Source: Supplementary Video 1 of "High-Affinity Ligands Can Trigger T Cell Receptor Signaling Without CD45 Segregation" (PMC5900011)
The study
The authors put anti-CD3 single-chain antibody fragments (scFv) of high or low affinity, on short or long tethers, onto glass-supported lipid bilayers. They drop T cells on them and ask how the membrane phosphatase CD45 is arranged relative to engaged T cell receptors, and how this relates to T cell activation.

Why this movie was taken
It is the live record for one ligand, OKT3-1, the high-affinity scFv on a short tether (one immunoglobulin-like domain, about 3.5 nm). A representative live Jurkat T cell lands on the bilayer. Imaging is by TIRF, which shows only fluorescence close to the glass. Green is CD3 (CD3ζ-GFP); red is CD45 (anti-CD45 Fab-DyLight650). Panels, judged from the colours: top left green, top right red, bottom left both merged; bottom right is a clock in minutes:seconds, from 00:00 to 08:22 over 30 frames. Scale bar 4 µm.

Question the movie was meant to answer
How are CD3 and CD45 distributed relative to each other at the contact surface, and does this change over time after the cell touches the bilayer?

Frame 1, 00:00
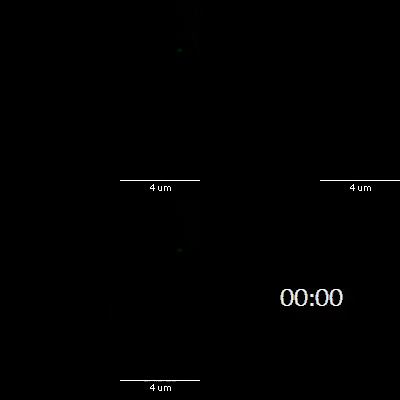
The Jurkat T cell has made almost no contact with the bilayer yet. Within the thin TIRF layer there is only one faint, sub-micrometre CD3ζ-GFP spot and no detectable CD45. The spot could be the tip of a microvillus making first contact, since T cells typically probe surfaces with such protrusions, but a single dim point could also be a stray membrane fragment, so this is a guess.

The bilayer stands in for an antigen-presenting cell. Its mobile OKT3 scFv binds CD3ε directly, bypassing peptide-MHC. In a T cell, Lck phosphorylates the CD3 and ζ tails, ZAP-70 docks there, and signalling follows. CD45 can strip those phosphates, although it also keeps Lck active by removing its inhibitory phosphate, so its position relative to engaged receptors matters. CD45's ectodomain is large: about 22 nm long in the shortest isoform and 40 nm in the longest, although the longest may tilt, whereas a bound TCR–pMHC pair spans roughly 15 nm (PMC6170634). In the kinetic segregation model, close contacts therefore squeeze CD45 out and let phosphorylation win.

With a short tether and high affinity, OKT3-1 should hold the membranes close together. The experiment asks whether CD3 and CD45 separate as this contact forms, and whether that arrangement lasts. This near-empty frame is the baseline before the contact forms.

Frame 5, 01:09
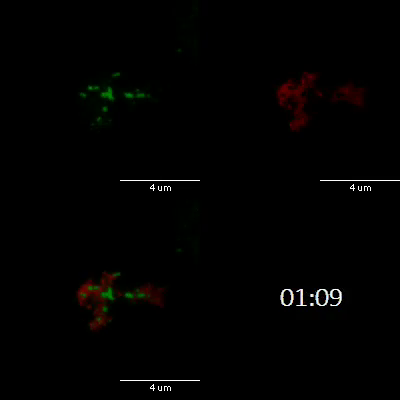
The T cell has landed and is spreading, and CD3 is separating from CD45 as the contact forms. By 00:18 it had a foothold under 1 µm wide, a CD45 patch with small CD3 spots mostly at its edge. By 00:36 the first clusters at this hub already sat in a CD45-poor notch, so sorting began within about 20 s of the first visible foothold. By 01:09 the foothold has grown into a branched contact over 4 µm long, probably pushed outward by actin-driven protrusions.

CD3ζ-GFP has brightened into discrete clusters, consistent with OKT3-1 trapping receptors as they bind. The largest clusters, at the hub and at the base of the long arm, hold only about a tenth of the CD45 signal of the contact around them. Because CD3 is bright there, the membrane must be near the glass, so these gaps suggest exclusion rather than lifted membrane. Smaller clusters still overlap CD45. CD45 also reaches beyond CD3 at the tip of the long arm, perhaps because newly arrived membrane has not yet engaged enough ligand to sort.

The original faint spot has stayed unchanged away from the landing site, so it was probably debris, not this cell's first contact.

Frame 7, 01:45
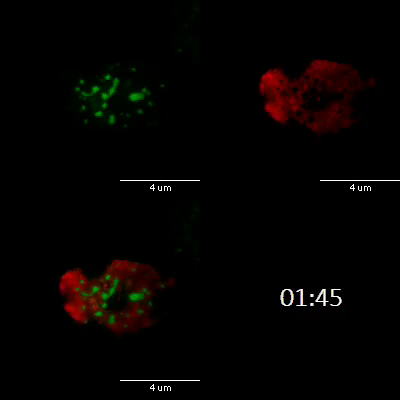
The T cell has changed from probing with separate arms to spreading as a broad sheet, and CD45 exclusion now occurs at many individual receptor clusters. Protrusions widened and joined by 01:45, giving a contact nearly 6 µm long, probably through branched actin growth downstream of receptor signalling.

CD3ζ-GFP clusters have multiplied across the new contact, while the two in the long arm merged into one large cluster, as expected if OKT3-bound receptors and the mobile ligand coalesce. Many small clusters now fill matching holes in an otherwise continuous CD45 layer, so local segregation has sharpened since 01:09. That fits short, tight bonds squeezing out tall CD45 cluster by cluster.

The spreading margins, especially the two lobes, are rich in CD45 and poor in CD3 clusters, so CD45 enters with new membrane before sorting. The central gap lacks both markers in places; there the advancing sheet has probably enclosed membrane still off the glass, so not every CD45 gap means exclusion.

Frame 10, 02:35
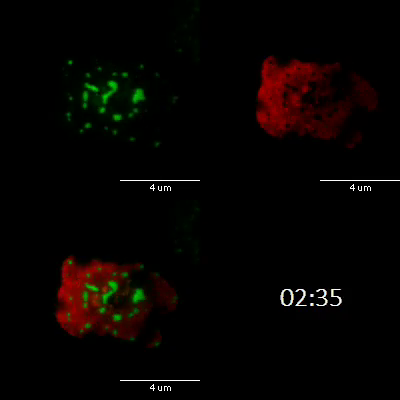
The T cell is consolidating its contact while extending the CD45-excluding pattern into newly added membrane. The lobes and main body have joined as the membrane between them reached the glass, widening the contact from about 3.6 to 4.2 µm with little gain in length. Small CD3ζ-GFP clusters now dot margins that were cluster-poor, some within about 17 s, suggesting that receptors bind OKT3-1 soon after membrane lands.

Older clusters stay largely in place, but neighbours fuse: one pair became a short bar and the large cluster absorbed a smaller one, probably by local diffusion and coalescence. The larger ones still sit in CD45 holes, so exclusion lasts as clusters grow. The smallest edge clusters lack clear holes, being either unsorted or too small to resolve.

CD45 has partly filled the central gap, supporting the idea that the membrane there was off the glass. Opposite the lobes, the edge attaches and detaches, leaving isolated CD45 patches, so adhesion there is less stable.

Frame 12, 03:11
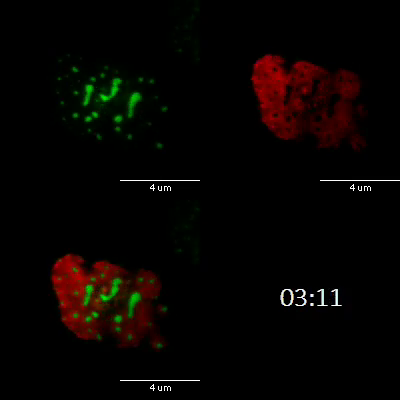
The T cell has begun drawing receptor clusters inward and fusing them, and CD45 stays excluded as they change shape. Small CD3ζ-GFP clusters near the lobes moved steadily toward the centre, about 0.3–0.4 µm in 36 s, while new faint ones appeared outside them. This could reflect retrograde actin flow, which carries TCR clusters inward in Jurkat cells on mobile anti-CD3ε (PMC2912367). The drift here, about 10 nm/s, is well below the mean actin flow of roughly 90 nm/s in that work, so clusters may be only loosely coupled to it or the flow here may be slower; this movie does not show actin.

Farther in, several pieces joined into one elongated cluster, and the largest cluster stretched and fused with a smaller neighbour. Each is now about 1 µm long or slightly more and has a matching slot in CD45, so the exclusion zone takes the cluster's shape. Several peripheral clusters now sit in distinct holes too, suggesting that sorting there has caught up.

The contact is no longer lengthening, but its area still rose by about 15%, to roughly 18 µm². A bay opened at the edge between the lobed side and the main body at 02:53 and closed by 03:11. The opposite edge lost its outermost patch, while a cleft there detached and was re-covered. The cell is thus reshaping its contact while sorting continues.

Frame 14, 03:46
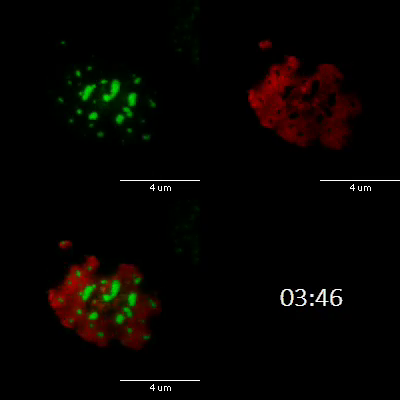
The T cell is compacting its receptor clusters as they move inward, and CD45 exclusion follows them through both fusion and splitting. Two CD3ζ-GFP clusters at the margin opposite the lobes moved steadily inward by about 0.6–0.8 µm in 35 s, and neighbouring spots at an adjacent edge joined. Inward movement from several sides strengthens the case for centripetal actin flow, though membrane retraction could contribute.

Deeper in, two pairs fused into short bars and then rounded up. The largest cluster did the reverse: its tail thinned and broke away, leaving a compact oval and smaller fragments, so these assemblies remain deformable, probably under cytoskeletal pull. CD45 gaps now match the new shapes, as expected if exclusion is maintained locally by bound receptors.

The lobed margin has become ragged, and one of its corners has lost contact over about 1 µm. At 03:28 that corner had narrowed to a stub carrying a faint CD3 spot; by 03:46 an isolated CD45 patch with a faint CD3 spot lies about 0.5 µm farther out. It is probably the tip of that same protrusion, still extending along the bilayer after the membrane behind it lifted.

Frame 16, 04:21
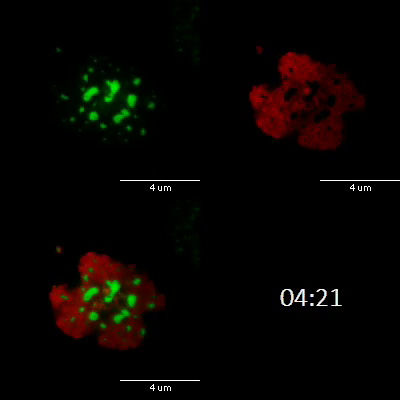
The T cell is now remodelling its edge much faster than its centre, and CD45 exclusion persists through both. Between 03:46 and 04:21 it spread broad CD45-rich lobes on two sides but lifted or withdrew membrane between others, leaving deep clefts that lack both markers, so this is detachment, not CD45 exclusion. Patchy actin protrusion and contraction probably drive this.

Small CD3ζ-GFP clusters near two of these clefts moved inward by about 0.4–0.5 µm, while the large inner ones barely moved. In Jurkat cells on mobile anti-CD3ε, actin flow slows toward the contact centre (PMC2912367), which would fit, although membrane withdrawal may have helped carry these clusters.

Inner clusters still fuse: one neighbouring pair joined into a bar lying in a single CD45 slot, and a small cluster docked onto the curved one, making it forked. The isolated outlying patch shrank to about half its area without joining the contact. It crept slightly farther out until 04:03, then swung back by about 0.5 µm, so the protrusion has probably stopped extending and begun to retract.

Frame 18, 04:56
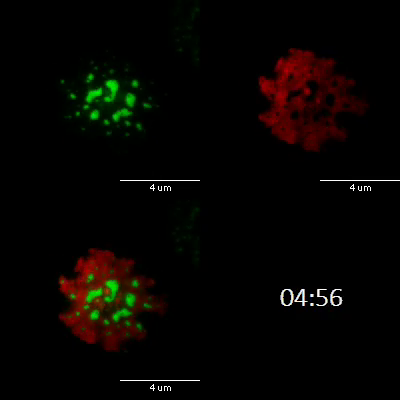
The T cell is replacing its deep lobes with a rounder, finely serrated edge, while receptor clusters keep compacting and excluding CD45. It re-covered much of the clefts on the lobed side and between the two broad lobes, while pulling one lobe's margin back by up to about 0.9 µm and another's by about 0.5 µm. Gains and losses nearly balanced, which is probably local actin protrusion offset by contraction, without net spreading.

Small CD3ζ-GFP clusters on several sides moved inward by about 0.2–0.4 µm, and two near a filled cleft fused. The forked inner cluster smoothed into a hook and its neighbour bent, both with CD45 gaps still matching. CD45 persists inside the hook's curve, so exclusion is confined to dense receptors rather than clearing the whole centre.

The outlying patch kept touching the bilayer as it slid another 0.9 µm or so toward the cell by 04:38, then probably merged with the nearest lobe, whose tip now carries a small CD3 spot. That fits a protrusion being reeled in.

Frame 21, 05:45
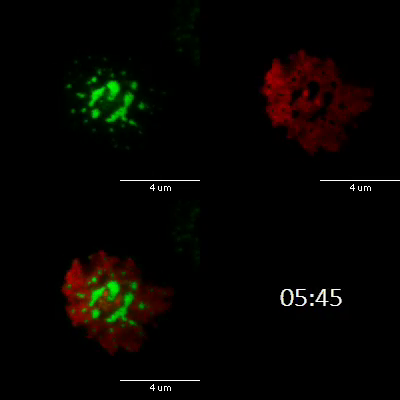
The T cell is joining its receptor clusters into fewer, longer assemblies while it keeps re-covering gaps at its edge. The inner oval CD3ζ-GFP cluster stretched toward the neighbouring bar and fused with it by 05:45. Smaller clusters at the bar's other end joined too, making a branched assembly almost 2 µm long. The bent cluster had already absorbed a small neighbour by 05:11. Several peripheral clusters moved inward by about 0.3–0.4 µm, so centripetal transport, probably by actin flow, is still supplying this fusion. Total CD3 signal rose by about 8% since 04:56 with almost no gain in contact area, so the contact is still accumulating receptors.

CD45 is depleted along much of the new assembly, so exclusion survives even this larger merger. The big clusters now surround a centre that keeps CD45 and a dim CD3 haze, perhaps unclustered receptor; they have not collapsed into one central cluster.

On one side, narrow fingers broadened into a lobe with CD45 but only faint CD3 spots, repeating the pattern of spreading before sorting. Nearby, a cleft deepened by 05:28 and was refilled by 05:45, showing how reversible edge attachment remains. Well apart from this cell, a dim CD3 signal with essentially no CD45 has built up at the edge of the field since landing, perhaps a second, poorly labelled cell or membrane debris.

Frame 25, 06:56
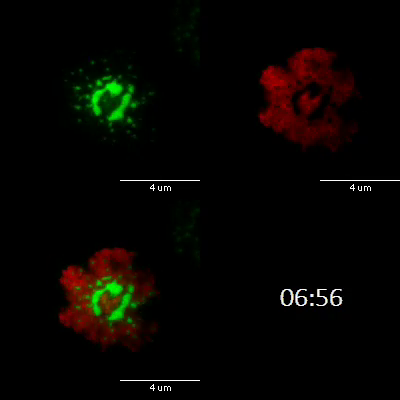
The T cell has organized its inner receptor clusters into a broken ring about 2 µm across, with a matching, nearly continuous zone of CD45 depletion. By 06:02 the bent and hooked CD3ζ-GFP clusters had joined; by 06:19 a separate round cluster docked onto one end, then blended into a smooth arc by 06:56. Opposite it, the branched assembly lost its side arms and thickened into a bar. This probably reflects inward transport plus coalescence, which shortens cluster borders.

CD45 remains as an island inside the ring, so its membrane is still near the glass and exclusion still follows dense receptors. The dense clusters may hinder CD45 from diffusing in or out, but the movie cannot test that.

The cell withdrew the CD3-poor side lobe to a thin finger by 06:37, then lost it, leaving a cleft; a cluster at its base moved inward about 0.4 µm. Few receptor bonds may have left that lobe poorly anchored. Small CD3 spots still dot the periphery, and those that could be followed all moved inward, so the supply of clusters probably continues.

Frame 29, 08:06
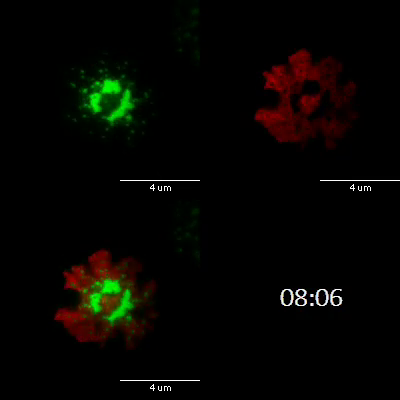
The T cell is rearranging its broken receptor ring, showing that even these dense assemblies can still both fuse and pinch. By 07:31 a neighbouring CD3ζ-GFP cluster had joined one end of the long bar, now about 2 µm long, and small clusters had merged into the arc's thick end. The arc thinned in the middle and pinched by 07:48 into a compact block and a short bar. A dimmer CD3 bridge spans the gap of about 0.2 µm, too narrow for this microscope to show whether the two have fully parted. Cytoskeletal pull, line tension drawing the block together, or both could explain this.

CD45 gaps match the new shapes, with a rounder hole under the block, while weak CD45 signal now appears at the pinch. That supports exclusion set locally by dense receptors and hints that the ring does not seal off the central CD45 island, which persists.

The edge has become more deeply lobed: a cleft beside the short bar advanced inward by roughly 0.7 µm, and another opened near the long bar. Both lack CD45 and most CD3, so membrane has probably lifted or withdrawn there. The contact has shrunk by about 10%, to roughly 15 µm², yet its total CD3 signal rose by about 7%. The anchored receptor core outlasts, and keeps growing within, this changing margin.

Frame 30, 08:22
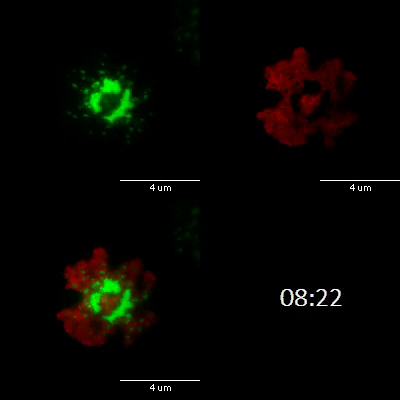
The T cell is holding its receptor core steady while it keeps reworking its edge. Over these 16 s the CD3ζ-GFP block, short bar and long bar barely moved, and their CD45 gaps and the central CD45 island persist. At the margin, the cell filled the notch between two neighbouring lobes and rounded out another, but narrowed one lobe to a blunt finger, opened a cleft beside it and deepened the one facing the long bar. Local actin protrusion and retraction probably explain this. A few CD3 spots remain around the deepened cleft where CD45 has gone, perhaps because receptor bonds still pin bits of membrane there.

For this cell, then, segregation began within about 20 s of the first visible foothold and lasted to the end, as small CD45-excluding clusters grew into a broken ring. Receptors kept accumulating even as the contact shrank. This fits kinetic segregation by short, tight bonds, although the movie does not measure membrane spacing or signalling. CD45 was never cleared from the whole contact.

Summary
OKT3-1 on the bilayer binds CD3ε and traps T cell receptors. Its short, strong bonds probably hold the membranes too close for tall CD45, which in other work can strip phosphates from CD3 tails.

At 00:00 the cell had almost no contact. By 00:18 it had a small foothold, and by 00:36 its first CD3ζ-GFP clusters already sat in a CD45-poor notch. By 01:09 it had a branched contact, with the largest clusters in CD45-poor areas. By 01:45 it was spreading as a sheet, with many clusters in matching CD45 holes, and by 02:35 small clusters dotted newly added margins. The contact reached about 18 µm² at 03:11. From then clusters moved inward and fused, probably carried by actin flow, while the edge repeatedly attached and withdrew. Fusion made an assembly almost 2 µm long by 05:45 and a broken ring about 2 µm across by 06:56. One arc of the ring pinched by 07:48, but the ring persisted to 08:22 around an island that kept CD45. Between 03:11 and 08:22 total CD3 signal rose by about 70% while the contact shrank to about 15 µm², so the contact kept gaining receptors without spreading.

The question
CD3 and CD45 share the contact but separate locally: dense CD3 clusters sit in CD45 gaps, while CD45 fills most of the surrounding membrane. Separation starts by 00:36, is clear at many clusters by 01:45 and 02:35, and lasts through 04:21, 05:45 and 08:22. Large clusters typically hold only about 10–25% of the CD45 signal around them. The pattern changes, from many small holes to larger slots and then a broken ring. The smallest clusters often lack resolvable holes, and gaps without either marker probably mean lifted membrane.

The movie answers the distribution question clearly for this cell. The companion movie, of one cell on the long-tether OKT3-CD43, gives a useful contrast: CD45 inside its dense CD3 areas stays about equal to that around them (ratio near 1). This supports tether length as the cause, but these are single cells, and neither movie measures membrane spacing or signalling, so the mechanism is only partly addressed.

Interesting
First, CD45 persists inside the receptor ring at 08:22 (confident). This could be trapped CD45 or a pool exchanging through breaks. Bleaching the island, or tracking single CD45 molecules, would distinguish these.

Second, large receptor assemblies fuse, pinch and shed pieces, and had not collapsed into one central cluster by 08:22 (confident of the shapes, unsure of the cause or whether the late pinch is a full break). They may behave as deformable patches pulled by actin, or the ring may be an intermediate. Imaging F-actin, acutely inhibiting actin or myosin II, and filming longer would test this.

Third, the edge detaches and reattaches while the CD3-rich core stays put; one CD3-poor lobe was lost between 05:45 and 06:56 (confident of the loss, moderately confident of detachment). Receptor bonds may help anchor the contact. Interference reflection microscopy with a membrane dye would confirm lifting; varying OKT3-1 density or adding ICAM-1 would test anchorage.

